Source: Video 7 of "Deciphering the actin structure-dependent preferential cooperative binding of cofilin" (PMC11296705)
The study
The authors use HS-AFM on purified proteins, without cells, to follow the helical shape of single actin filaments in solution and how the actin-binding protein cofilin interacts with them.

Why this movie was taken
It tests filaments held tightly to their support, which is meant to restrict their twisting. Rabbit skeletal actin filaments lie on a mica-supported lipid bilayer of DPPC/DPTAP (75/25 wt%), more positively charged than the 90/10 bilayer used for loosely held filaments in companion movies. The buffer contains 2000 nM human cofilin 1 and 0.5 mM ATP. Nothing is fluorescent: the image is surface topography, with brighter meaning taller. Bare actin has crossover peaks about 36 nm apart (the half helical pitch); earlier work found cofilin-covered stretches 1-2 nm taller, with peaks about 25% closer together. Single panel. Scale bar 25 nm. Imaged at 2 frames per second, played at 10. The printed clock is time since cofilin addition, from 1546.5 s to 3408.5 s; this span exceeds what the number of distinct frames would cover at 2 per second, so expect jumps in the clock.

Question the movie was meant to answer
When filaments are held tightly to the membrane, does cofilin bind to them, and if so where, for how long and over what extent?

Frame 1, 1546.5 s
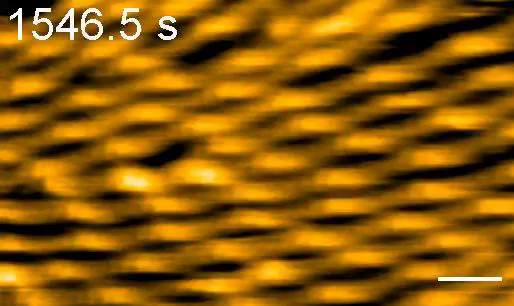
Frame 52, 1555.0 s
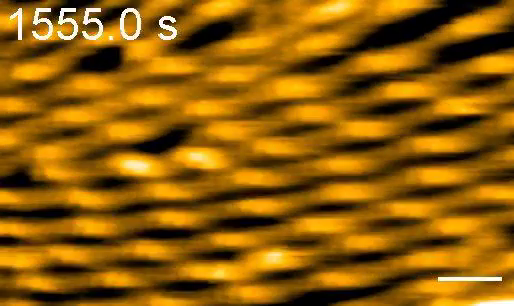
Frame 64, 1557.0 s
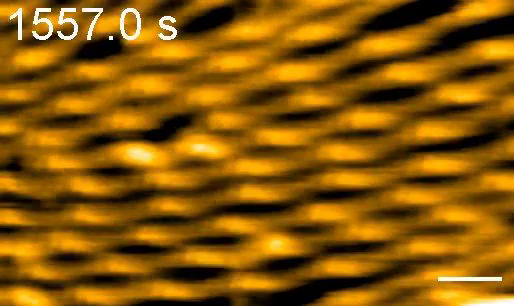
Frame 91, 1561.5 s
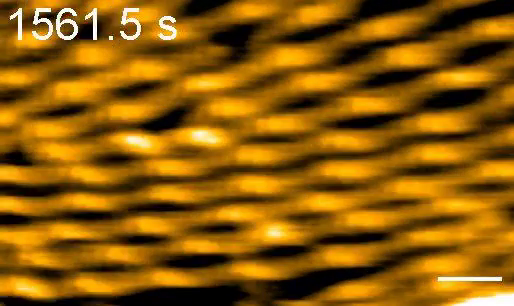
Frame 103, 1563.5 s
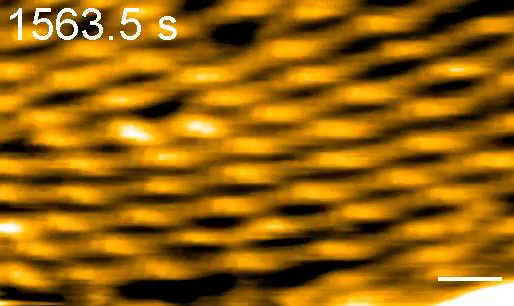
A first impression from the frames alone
A short-pitch, two-crossover cluster stays the same size for at least 46 s in 2 µM cofilin. Seen: two neighbouring peaks stay taller than the rest and about 24-28 nm apart from 1546.5 to 1593.0 s, against about 35 nm on bare stretches. The next crossovers stay ordinary and the filament is not visibly cut. The flanking intervals are about 30 nm, at the short end of the bare range. Established: cofilin binding is cooperative and overtwists actin, so a cluster in excess cofilin would normally grow by recruiting neighbours. Inference: this is probably a cofilin cluster that can persist but not spread, because the adjoining actin is held by the membrane and cannot rotate. Overtwist may leak about one crossover past the boundary without a height rise. Height alone does not identify cofilin.

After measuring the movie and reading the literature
Small cofilin patch on pinned actin stays put
On one actin filament held tightly to a membrane, a probable two-crossover cofilin patch kept its size for 46 seconds in excess cofilin, although the bare actin beside it was already shortened.

The tests that would identify cofilin and its obstacle cannot be run here: there is no label, no polarity mark, no cofilin-free 75/25 control, and membrane charge changes together with grip. What follows concerns one pair on one filament.

Cofilin normally spreads along actin: a small patch overtwists the filament, the overtwist reaches about one bare half helix toward the pointed end, and that stretch fills next. The source paper restrains this by holding filaments tightly to a charged bilayer. The first reader picked out two tall crossovers that seemed to persist without growing.

The pair is real. In 94 distinct scans its crossovers are taller than nearly everything else (609 and 594 against 426) and 26.5 nm apart, 0.74-0.78 of local bare spacing. Tall area around them does not grow.

Three details change. Spacing varies across the field on every filament; compared locally, the right flank is definitely short (0.83-0.86) and the next interval nearly normal. The filament is broken on the left, about 20-45 nm beyond the pair, while four of four neighbours show no gap. And the left crossover lost most of its extra height for about 3 s before recovering.

The best explanation, an inference, is a small cofilin cluster that did not spread: height, pitch, one-sided shortening and the cut match published behaviour. The proposed reason, that adjoining actin cannot rotate, is only partly right, because the adjoining half helix is already short. Twist restraint, hidden sites or repulsion by the bilayer could each block recruitment.

Several results limit this. Only two of five tall crossovers in this field are tall in at least 95% of scans; three come and go. Tall crossovers elsewhere do not all have a short flank. One of 41 bare crossovers without cofilin also looks tall. Tall area grew in two of two loose-bilayer movies, but one filament in Video 10 seems, by eye, to spread little, and delays of 31-40 s occur on loose bilayers at lower cofilin. So 46 s is suggestive, not decisive.

The paper already reports severely inhibited expansion and blames suppressed twisting. Its Fig 8A even plots one lasting tall peak with a short flank, although the text calls the clusters transient. What remains beyond it is modest: one shortened flank left bare for 46 s in 2 µM cofilin, where loose-membrane flanks fill within about 0-5.5 s. Labelled cofilin imaged from addition would identify the patch; varying restraint at fixed charge would test the cause.

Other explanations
1. Charge or crowding rather than twist: the more cationic bilayer and close-packed filaments hide or repel cofilin sites (inference). For: the field is packed and the pair sits beside a gap. Nothing here tests it, because DPTAP changes charge and grip together. About 30% as main cause of the stall.
2. Filament-end or packing defect without cofilin: actin beside a break stands taller and shortens. For: an end about 20-45 nm away and a gap alongside. Against: the spacing change has the cofilin size, and tall single crossovers also occur inside the packed array. About 15-20%.
3. Ordinary slow growth: a pause of 46 s by chance. For: 31 s and 40 s delays on loose membrane, and a spot in Video 10 that spreads little by eye. Against: here cofilin is 2 µM and the whole field stays sparse. About 15% as main cause of the stall.
4. Debris or another protein on top: raises height, does not shorten spacing. About 5%.
5. Overlapping filaments: the trough between the peaks is 337, versus about 250 in a bare trough and 212 toward the neighbour, favouring one filament. About 5%.
6. Imaging artefact: repeated scans, drift and scanner stretch were handled; stretch is real and biased the uncorrected spacings. Display clipping prevents calibrated heights.

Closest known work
Nearest: PMC11296705 (source, opened): same stall and proposed cause. Left as new: this pair's at least 46 s persistence against the word 'transiently', and the remark that its short flank stayed bare; Fig 8A plots a similar 18 s case.
PMC4337605 (Ngo 2015, opened): same height and pitch signature, same one-sided one-half-helix shortening, severing near cluster ends, and the statement that filaments must be free to move to bind cofilin. Differs: 9:1 lipid, clusters grow.
PMC10949937 (fascin bundles, passages opened): crosslinked filaments start clusters up to 100-fold more slowly but grow them only about 1.5-fold more slowly in two-filament bundles; twist-anchored filaments sever faster. Differs: crosslinker, and growth slowed rather than stopped.
PMC7961102 and PMC5071871: abstracts only. Wioland 2019 (twist-constrained filaments): seen only as a citation in PMC10949937, not found by search.

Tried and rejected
- Comparison with one global pitch: rejected, spacing drifts across the field.
- Joining the left peak to the upper neighbour: the trough is darker than along the pair.
- Linking the first field to 2063 s: correlation 0.22, not the same field, so the pair cannot be followed past 1593 s.
- 2137 to 2757 s: the field returns (correlation 0.79). 1 tall crossover, ordinary in the first half of 2063-2137 s and tall in the second (about 434 then 598), is tall again at its matched place in 2757-2790 s (local correlation 0.91). A second candidate failed the local match (0.52) and is not claimed. Turnover in the unrecorded 620 s is possible.
- 'Small clusters here are lasting rather than transient', as a general claim: dropped. Of the 12 tall crossovers scored across four clips (two clips share a field), 7 were tall in at least 95% of scans and 5 in 53-84%.
- Some links in the last field were wrong (intervals 18.6 and 24.0 nm) and were not used.
- Growth controls use a brightness threshold with different display scales and moving fields; they show trend only, and the upper filament of Video 10 was not measured separately.
- Absolute height: not recoverable, colour scale unlabelled.

